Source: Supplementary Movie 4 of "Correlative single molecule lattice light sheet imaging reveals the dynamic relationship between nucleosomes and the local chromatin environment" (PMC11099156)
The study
The authors image single nucleosomes together with the density of the surrounding chromatin in cultured mammalian cell nuclei.

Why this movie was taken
It illustrates the fixed-cell super-resolution work and its processing. The cells should be Cos7 expressing HaloTag-histone H2B, labelled with the blinking dye JF630B, paraformaldehyde-fixed and imaged by highly inclined swept tile microscopy (25 ms exposures, 100,000 frames per field). Bright spots in the raw view are blinking dye on H2B. In the paper's pipeline, localizations are blurred into a simulated light sheet image, deconvolved and divided into seven chromatin density classes, which are then assigned to each localization. One panel; labels change from "JF630b blinking" to "Overlay localizations". Colours there probably mark density class; no key is visible. No treatment is labelled. A frame number, not a time, is printed at the start. Scale bar probably 1 µm (as in the related figure; not stated for the movie).

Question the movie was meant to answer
How are nucleosomes arranged in the nucleus, and how can each be related to its local chromatin density?

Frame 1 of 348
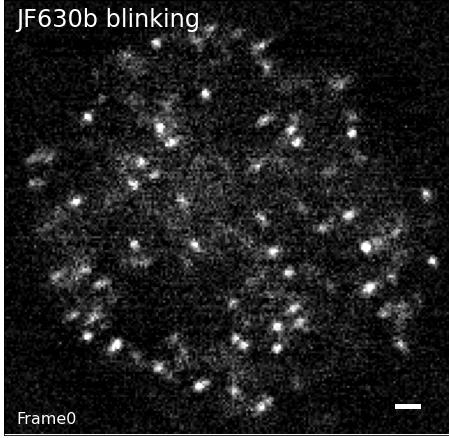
The nucleus holds its DNA wrapped around histone octamers as nucleosomes, each normally carrying two copies of H2B. In living cells these fibres fold into irregular compact domains, often enriched at the nuclear envelope and around nucleoli, with looser chromatin between them where transcription factors and polymerases tend to work. This should be a Cos7 nucleus whose HaloTag-H2B has been incorporated into chromatin and then locked in place by paraformaldehyde, so the arrangement is a snapshot and later flicker will report dye chemistry, not chromatin motion. JF630B spends most of its time in a dark, closed form and only briefly opens to fluoresce, which lets crowded nucleosomes be located one at a time and then related to the density around them.

At this moment only a few dozen H2B labels are clearly emitting, as isolated spots across a rounded nucleus, probably about 16 µm wide if the bar is 1 µm. Several lie along its lower margin, consistent with peripheral chromatin; fainter, smeared spots are probably labels out of focus. A sparsely lit patch in the lower left interior could be a nucleolus or chromatin-poor space, but with nearly all labels dark, chance could equally leave it empty. Chromatin density cannot yet be read.

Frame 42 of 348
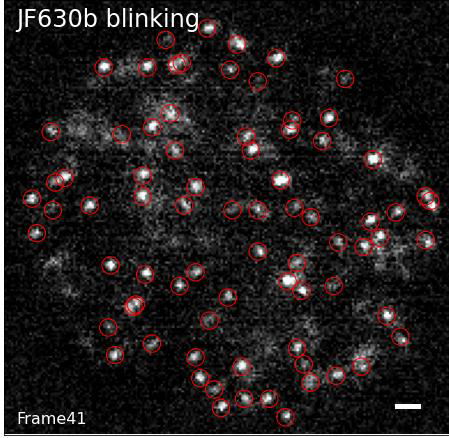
Different H2B-bound dyes are opening and closing in turn, so each moment samples another small subset of the same fixed nucleosomes. The set of lit spots is almost entirely replaced while the rounded nuclear outline stays put, as expected if the dye switches and the chromatin does not move. Molecules are now being picked out: about 70 compact spots are circled, while broad hazy patches are mostly left out, probably because those labels lie above or below the focal plane.

Several circled H2B labels lie within the lower-left patch that looked empty at first, so its emptiness was at least partly chance, and a label-free nucleolus there is now less likely. Some circles overlap, with centres roughly 0.15–0.4 µm apart if the bar is 1 µm. That is far wider than a nucleosome (about 11 nm), so the wider pairs are probably separate nucleosomes, perhaps in one domain. The closest pairs share one blurred spot, so they could instead be a single label fitted twice. Too few positions have accumulated to reveal density.

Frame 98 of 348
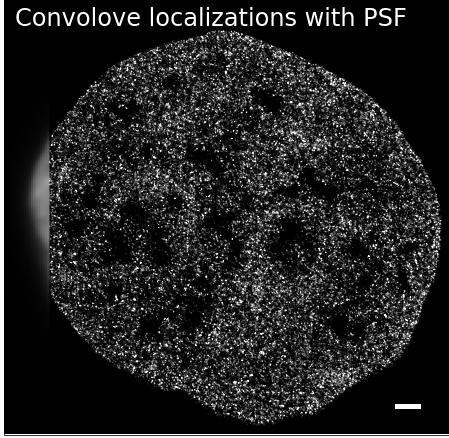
The fixed nucleus now shows its chromatin architecture, because at least 100,000 separate H2B blinks have been summed into one map. Nucleosomes are spread unevenly, in dense clumps and looser stretches broken by many gaps about 0.5–1.5 µm across (if the bar is 1 µm). The same gaps were there at 10,000 localizations and remained at 100,000, and positions added last favour the same clumps as the first ones, so chance sampling cannot explain them. After that only the counter climbs, to 240,000, while the displayed map stays the same, so the higher counts test nothing further. The gaps are probably interchromatin space, which in other nuclei holds splicing speckles and other bodies. A larger hole right of centre, partly ringed by denser chromatin, could be a nucleolus, though nothing here marks one. H2B also forms a dense rim along parts of the edge, consistent with heterochromatin at the lamina. The brightest dots may be one dye blinking repeatedly.

The lower-left patch contains some real gaps, but overall its H2B signal is only about a fifth below the nuclear average, so its early emptiness was mostly chance. The smooth blur entering from the left is simulated light sheet resolution, the first step toward assigning density, and not chromatin rearranging.

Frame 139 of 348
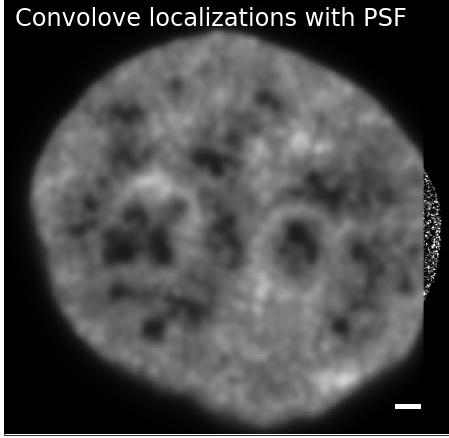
The fixed chromatin has not moved. Its nucleosome positions are being averaged into neighbourhood density, the scale at which domains, rather than single nucleosomes, show. Right of centre, H2B now forms a nearly complete ring around a depleted core about 2 µm across (if the bar is 1 µm), which strengthens the nucleolus reading: in other cells, compact chromatin wraps the nucleolus while its RNA- and protein-rich interior holds little DNA. Left of centre, several dark pockets sit together under a dense chromatin cap, probably a second, lobed nucleolus, so I was likely wrong to count those gaps as interchromatin space. Smaller, unringed holes still fit that space.

Dense chromatin also stands out as patches, including one against the lower right nuclear edge. Most of the thin peripheral rim has faded, probably because blurring mixes a layer thinner than the simulated resolution with the empty space outside. The same mixing fills the holes with grey, so that grey is not proof of nucleosomes inside.

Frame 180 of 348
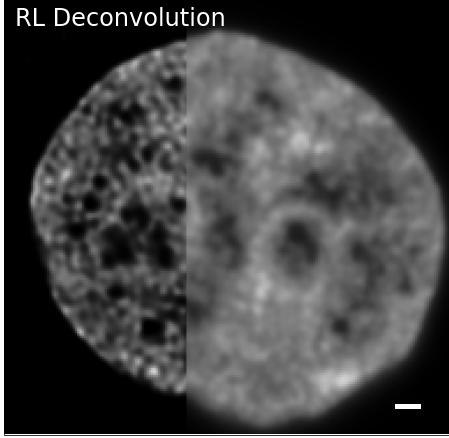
The chromatin is still the same fixed snapshot, but reversing the simulated blur brings out its domain organisation. In the left two-fifths of the nucleus processed so far, the even grey resolves into nucleosome-rich clumps and strands, roughly 0.2–0.4 µm wide (if the bar is 1 µm), interwoven with nucleosome-poor pockets. That fits compact domains threaded by interchromatin space; super-resolution and electron microscopy of other cells find reticular domains mostly 200–300 nm wide (PMC7531892). The contrast between clumps and pockets is stronger than randomly scattered labels would give, so much of the patchiness is real. The width is less secure, because the same blurring and deconvolution turn random points into grains of similar size.

The pockets of the probable lobed nucleolus are now nearly black, which supports the view that their grey was spillover. Thin chromatin bridges still separate them, perhaps strands entering between lobes. Their cap no longer stands out as the brightest chromatin: it is a continuous patch with few gaps, so its earlier brightness came partly from tight filling rather than exceptional peaks. The thin peripheral rim has returned, consistent with lamina-associated chromatin, though deconvolution can exaggerate edges.

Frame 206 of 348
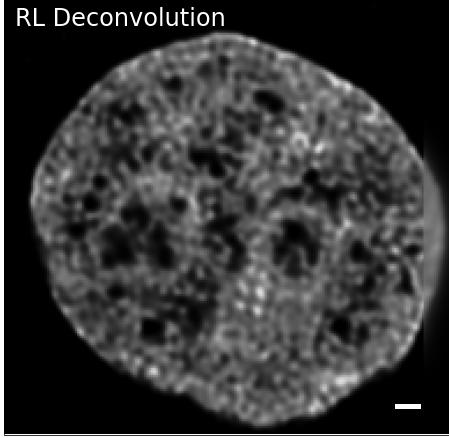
The fixed nucleus has not changed, but with deconvolution now covering all but a sliver at the right edge, its chromatin proves patchy on two scales. Fine clumps and strands run throughout, while whole regions differ in openness. Chromatin below the right-hand nucleolus is fine-grained with few large gaps, whereas wider nucleosome-poor channels flank it on both sides. Such micrometre-scale differences might reflect neighbouring chromosome territories or more compact regions, but H2B alone cannot tell.

The core of that nucleolus is now mostly black, as expected if H2B is scarce there. Faint strands project into it from below, either chromatin entering the nucleolus or nucleosomes just above or below it. The ring I called nearly complete is really an uneven shell of clumps that merges with surrounding chromatin. Beside it, several bright H2B foci, about 0.3 µm wide if the bar is 1 µm, could be perinucleolar heterochromatin, though deconvolution may exaggerate their separation.

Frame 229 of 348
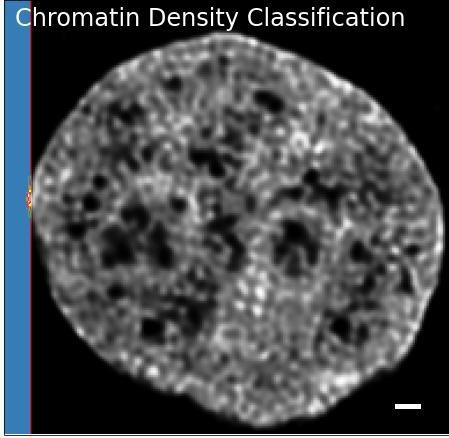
The fixed chromatin itself is unchanged; its continuous H2B density is now starting to be sorted into discrete classes. With deconvolution complete, the last sliver at the right edge resolves into a thin, bright H2B rim. Dense peripheral chromatin therefore appears on both sides of the nucleus, consistent with lamina-associated heterochromatin, though the rim is uneven and breaks into clumps along the lower border. The overall brightening is only display scaling: the image gains about a quarter uniformly, and no H2B can be added.

Classification has only reached the left tip of the nucleus. The space outside, which has no chromatin, carries a single label, so that label means absence of H2B rather than open, active chromatin. Whether nucleolar cores and interchromatin pockets get a class of their own cannot be read yet. At the tip, several classes crowd into about 0.2 µm (if the bar is 1 µm). Density does climb into the rim there, but residual blur would create intermediate steps even at a sharp chromatin boundary, so they need not be distinct chromatin states.

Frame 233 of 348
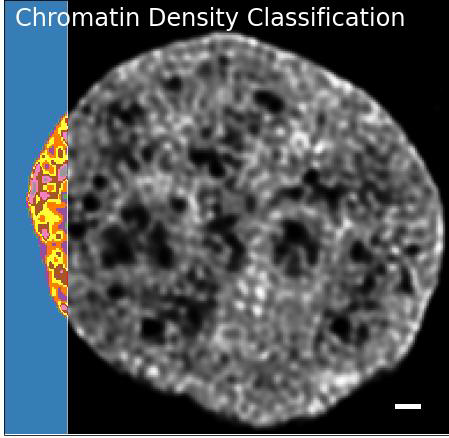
The fixed chromatin is unchanged, but with about 1.5 µm of the nucleus's left side now classified (if the bar is 1 µm), its density classes form nested domains. The class order can be read from the H2B signal: the brightest clumps become dense cores, roughly 0.2–0.4 µm wide, surrounded by intermediate classes and separated by sparser pockets. Blur would also make shells around any clump, so they need not be separate layers of chromatin.

Peripheral chromatin proves discontinuous. A dense strip about 1.5 µm long follows the edge at the tip, probably lamina-associated heterochromatin. Below it, low-density classes reach the edge before another small dense focus appears. Such gaps could be chromatin less tightly held at the lamina, or uneven labelling. These sparse stretches are broader than the thin class steps beside the dense strip, so blur alone is unlikely to explain them.

Most internal pockets so far fall in low classes distinct from the empty outside, but the large nucleolar cores have not been reached.

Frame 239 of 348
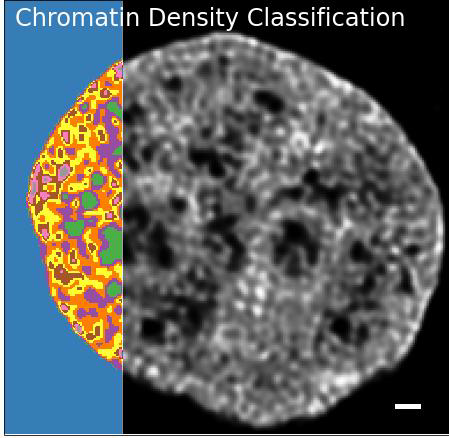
The lowest H2B density class has now spread into the nuclear interior, and it includes the outer lobe of the probable left nucleolus. That lobe appears as a chromatin-poor area about 0.9 by 1.4 µm so far (if the bar is 1 µm), thinly edged by the next class up. Smaller pockets, mostly 0.4–0.7 µm wide, fall in the same class, so density alone cannot separate nucleolus from interchromatin space. In other nuclei sorted into seven DNA-density classes, the lowest was likewise close to background and largely the DNA-poor interchromatin space (PMC4108088). The second-lowest class joins some pockets into sparse channels, where factors could probably move more freely.

Neither cores nor pockets share the outside's label. Seven classes now appear inside the nucleus, matching the paper's total, so the outside is probably excluded background rather than a density class.

Intermediate classes fill most of the classified chromatin, while dense cores remain small islands. More dense foci punctuate both flanks of the edge between less dense stretches, supporting patchy peripheral compaction, although uneven labelling remains possible. The fixed chromatin has not moved.

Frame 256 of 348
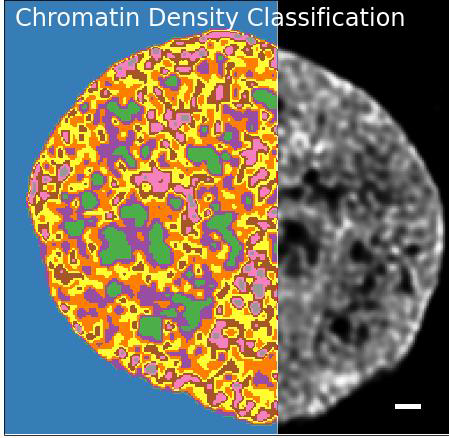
The chromatin remains a fixed snapshot, and with about 60% of the nucleus's width now classified, its densest and sparsest domains turn out to be close neighbours. The probable left nucleolus has two main lobes and a smaller one in the lowest H2B class, joined by the second-lowest class into one poor territory nearly 3 µm wide (if the bar is 1 µm). That supports a single lobed nucleolus with only sparse chromatin between lobes, though H2B cannot prove it. Its cap is a continuous patch about 1.3 µm wide, mostly in the second-highest class, so "small islands" undersold how far compact chromatin extends.

The bright foci near the right-hand nucleolus reach the top class, as small cores in partly shared dense surroundings. An irregular low-density channel lies within about 1.5 µm of them. Lowest-class pockets stay off the nuclear edge, where another dense strip, nearly 2 µm long, appears along the top, probably lamina-associated heterochromatin.

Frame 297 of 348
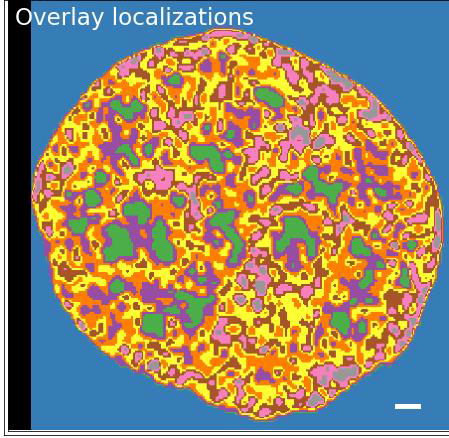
The fixed chromatin is unchanged, but its density map is now complete and shows compaction distributed unequally. Three of the four largest patches of the densest class lie along the right-hand nuclear edge: two near the upper right and one in a dense block almost 2 µm wide at the lower right (if the bar is 1 µm). The fourth, about 0.7 µm across, lies well inside the nucleus above the right-hand nucleolus. Within about 1.5 µm of the edge, this class fills roughly 5% of the right half but only 1% of the left. Lamina-associated heterochromatin is a likely cause at the edge. However, interior H2B density is also about 15% higher on the right, so a nucleus-wide gradient in focus or detection could contribute.

The right-hand nucleolus has an arched lowest-class core, with sparse chromatin entering from below. Its shell is thin dense chromatin above but only intermediate density at the upper right, so compact chromatin does not fully enclose it. The chromatin below contains almost no lowest-class pockets, unlike both flanks, which supports the regional difference noted earlier.

Individual H2B positions are not yet visible over the map. Assigning them will give each nucleosome a neighbourhood, but not an independent one, because the same blinks built the density.

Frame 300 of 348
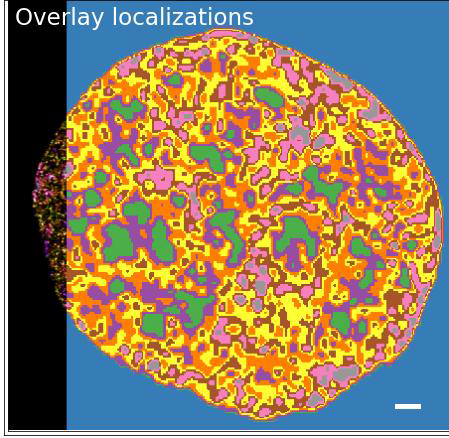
The fixed chromatin is unchanged, but its individual H2B labels reappear, each now apparently carrying the density class of its surroundings. Over the left 1.4 µm or so of the nucleus (if the bar is 1 µm), the solid domains break into fine points and small clusters separated by dark gaps. A class therefore describes a neighbourhood and does not mean nucleosomes fill it evenly. Some gaps may be real space between fibres, but unlabelled or undetected H2B would leave them too.

At the tip, many labels in the second-highest class crowd along the edge, so the probable lamina-associated strip rests on many H2B positions. Lower down, low-class labels also lie at the edge: chromatin there is sparser but not absent, although weaker labelling could look the same. No positions appear beyond the border, but the summed map was already empty there, perhaps because it was cropped to the nucleus, so this does not independently test what the outside label means. The nucleolar lobes, where stray H2B would be most informative, have not been reached.

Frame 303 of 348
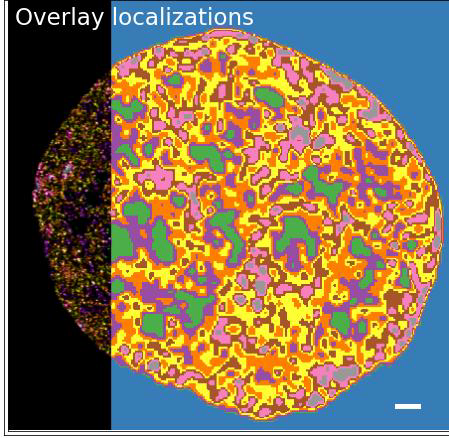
The fixed chromatin is unchanged, but its H2B positions now cover the left 3 µm or so of the nucleus (if the bar is 1 µm) and show that the lowest-density pockets really are poor in detected nucleosomes. Two or three pockets, about 0.5 µm wide, contain almost no visible labels, while points of the second-lowest class are scattered around them. The pockets are therefore not merely products of blur and deconvolution, although missed labels or dim display could hide a few nucleosomes. They probably belong to interchromatin space, where splicing bodies or other machinery could sit.

Only the outer edge of the probable left nucleolus has been reached, and it too looks nearly empty. By contrast, the top-class focus about 1 µm inside the tip is a tight group of bright positions, as expected for a compact domain, although repeated blinking could inflate it. Intermediate chromatin between these extremes is a looser, grainy scatter.

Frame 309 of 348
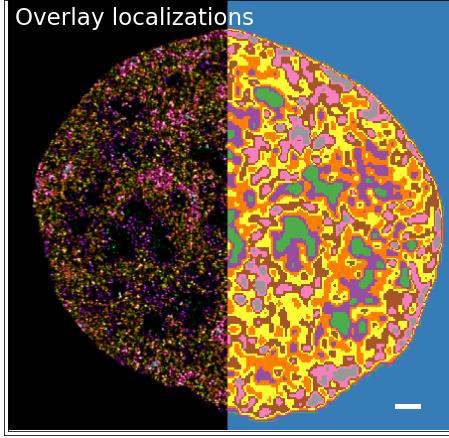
The fixed chromatin has not moved, but H2B positions now cover nearly half of the nucleus and reach the nucleolar lobes, the test I was waiting for. The probable left nucleolus is sparsely populated rather than empty: its two main lobes hold a few faint, scattered lowest-class labels. These could be nucleosomes entering the nucleolus, chromatin just above or below it, or H2B not bound to DNA. Between the lobes, second-lowest-class labels form a loose scatter, so the bridge seen after deconvolution rests on real positions and was not created by that step.

The cap above it is a crowd of second-highest-class positions about 1.3 µm wide (if the bar is 1 µm), with dark gaps still showing inside, so even compact chromatin looks clustered rather than solid here. Similar crowds lie near the upper and lower nuclear edges. Dense classes holding crowded labels is partly built in, because the same blinks defined the classes; the uneven scatter within each class is the new information.

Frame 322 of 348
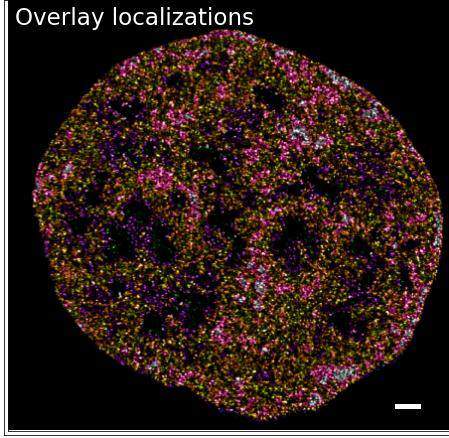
The fixed chromatin is unchanged, but every displayed H2B position across the nucleus now carries a density class, so each label can be read together with its neighbourhood. The right-hand nucleolus passes the same test as the left: its arched core is almost free of labels, while second-lowest-class positions enter from below. The strand there rests on real detections, though chromatin just above or below the nucleolus could also supply them.

Top-class labels crowd along the right nuclear edge, consistent with lamina-associated heterochromatin. The interior top-class patch, about 0.7 µm wide (if the bar is 1 µm) and roughly 4 µm above the nucleolus's centre, also holds a dense group of labels, so strong compaction need not involve the lamina. Its labels look clumped, with dark gaps.

Below the nucleolus, mostly intermediate labels form an even grainy scatter. Whether nucleosomes move differently in these settings requires living cells.

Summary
The nucleus packs DNA around histone octamers, and those nucleosomes gather into denser and looser domains. Here H2B should mark them in a fixed Cos7 nucleus, so the flicker is dye switching and the later changes are analysis steps; the chromatin itself never moves. No clock is shown, so I use frame numbers. At frames 1–42 small, changing subsets of H2B labels emit and are located. Their sum shows uneven chromatin with persistent gaps; the displayed map stops changing at 100,000 localizations (frame 60), although the counter climbs to 240,000. Averaging (frame 139) brings out a ring of chromatin around a probable nucleolus, and deconvolution (frames 180–229) resolves clumps, strands and pockets. Their contrast is stronger than random labels would give, but their fine width is partly set by the processing. Density classification (frames 229–297) shows compact cores set in intermediate chromatin, with poor pockets often nearby. Finally (frames 300–322), individual H2B positions take the class of their surroundings: the poorest pockets and nucleolar cores hold few labels, while the densest domains hold crowded, clumped ones.

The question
The movie answers this partly. It shows clearly how each detected H2B can be related to local density: positions are summed (by frame 60), blurred and deconvolved (frames 139–229), classified (complete by 297) and labelled by class (frames 300–322). It also shows that nucleosomes are arranged unevenly, in clustered compact domains, broad intermediate chromatin and nearly empty pockets. Nearly two-thirds of the densest-class area lies within about 1.5 µm of the nuclear edge (if the bar is 1 µm), a zone making up just over a third of the nucleus (frame 297). Late localizations favour the same places as early ones, so the pattern is not sampling noise. However, the same blinks define both density and position, so the match between them is partly built in. Repeated blinking and missed labels also limit nucleosome counting. One fixed nucleus cannot show typical arrangement or motion.

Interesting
First, the right-hand nucleolus has an incomplete dense shell, with sparse H2B projecting into its core from below (frames 297, 322). This could be chromatin, perhaps ribosomal DNA, entering the nucleolus. I am moderately sure of the pattern but not of its identity, since chromatin above or below could contribute. Three-dimensional imaging with nucleolar markers and rDNA FISH would test it.

Second, the densest class fills about 5% of the outer 1.5 µm on the right half but only 1% on the left (frame 297). Lamina contact may be locally uneven. Confidence is low to moderate, because H2B in the interior is also about 15% denser on the right, so a gradient in focus or labelling could do part of this. Co-imaging lamin B1, H3K9me2 and a DNA stain through depth would help.

Third, a top-class cluster about 0.7 µm wide (if the bar is 1 µm) lies more than 2 µm inside the nucleus (frames 297, 322), perhaps heterochromatin compacted without the lamina. I am fairly sure of the cluster in this plane and unsure of its cause; the envelope above or below cannot be seen. H3K9me3 and centromere staining, repeated across nuclei, would test this.

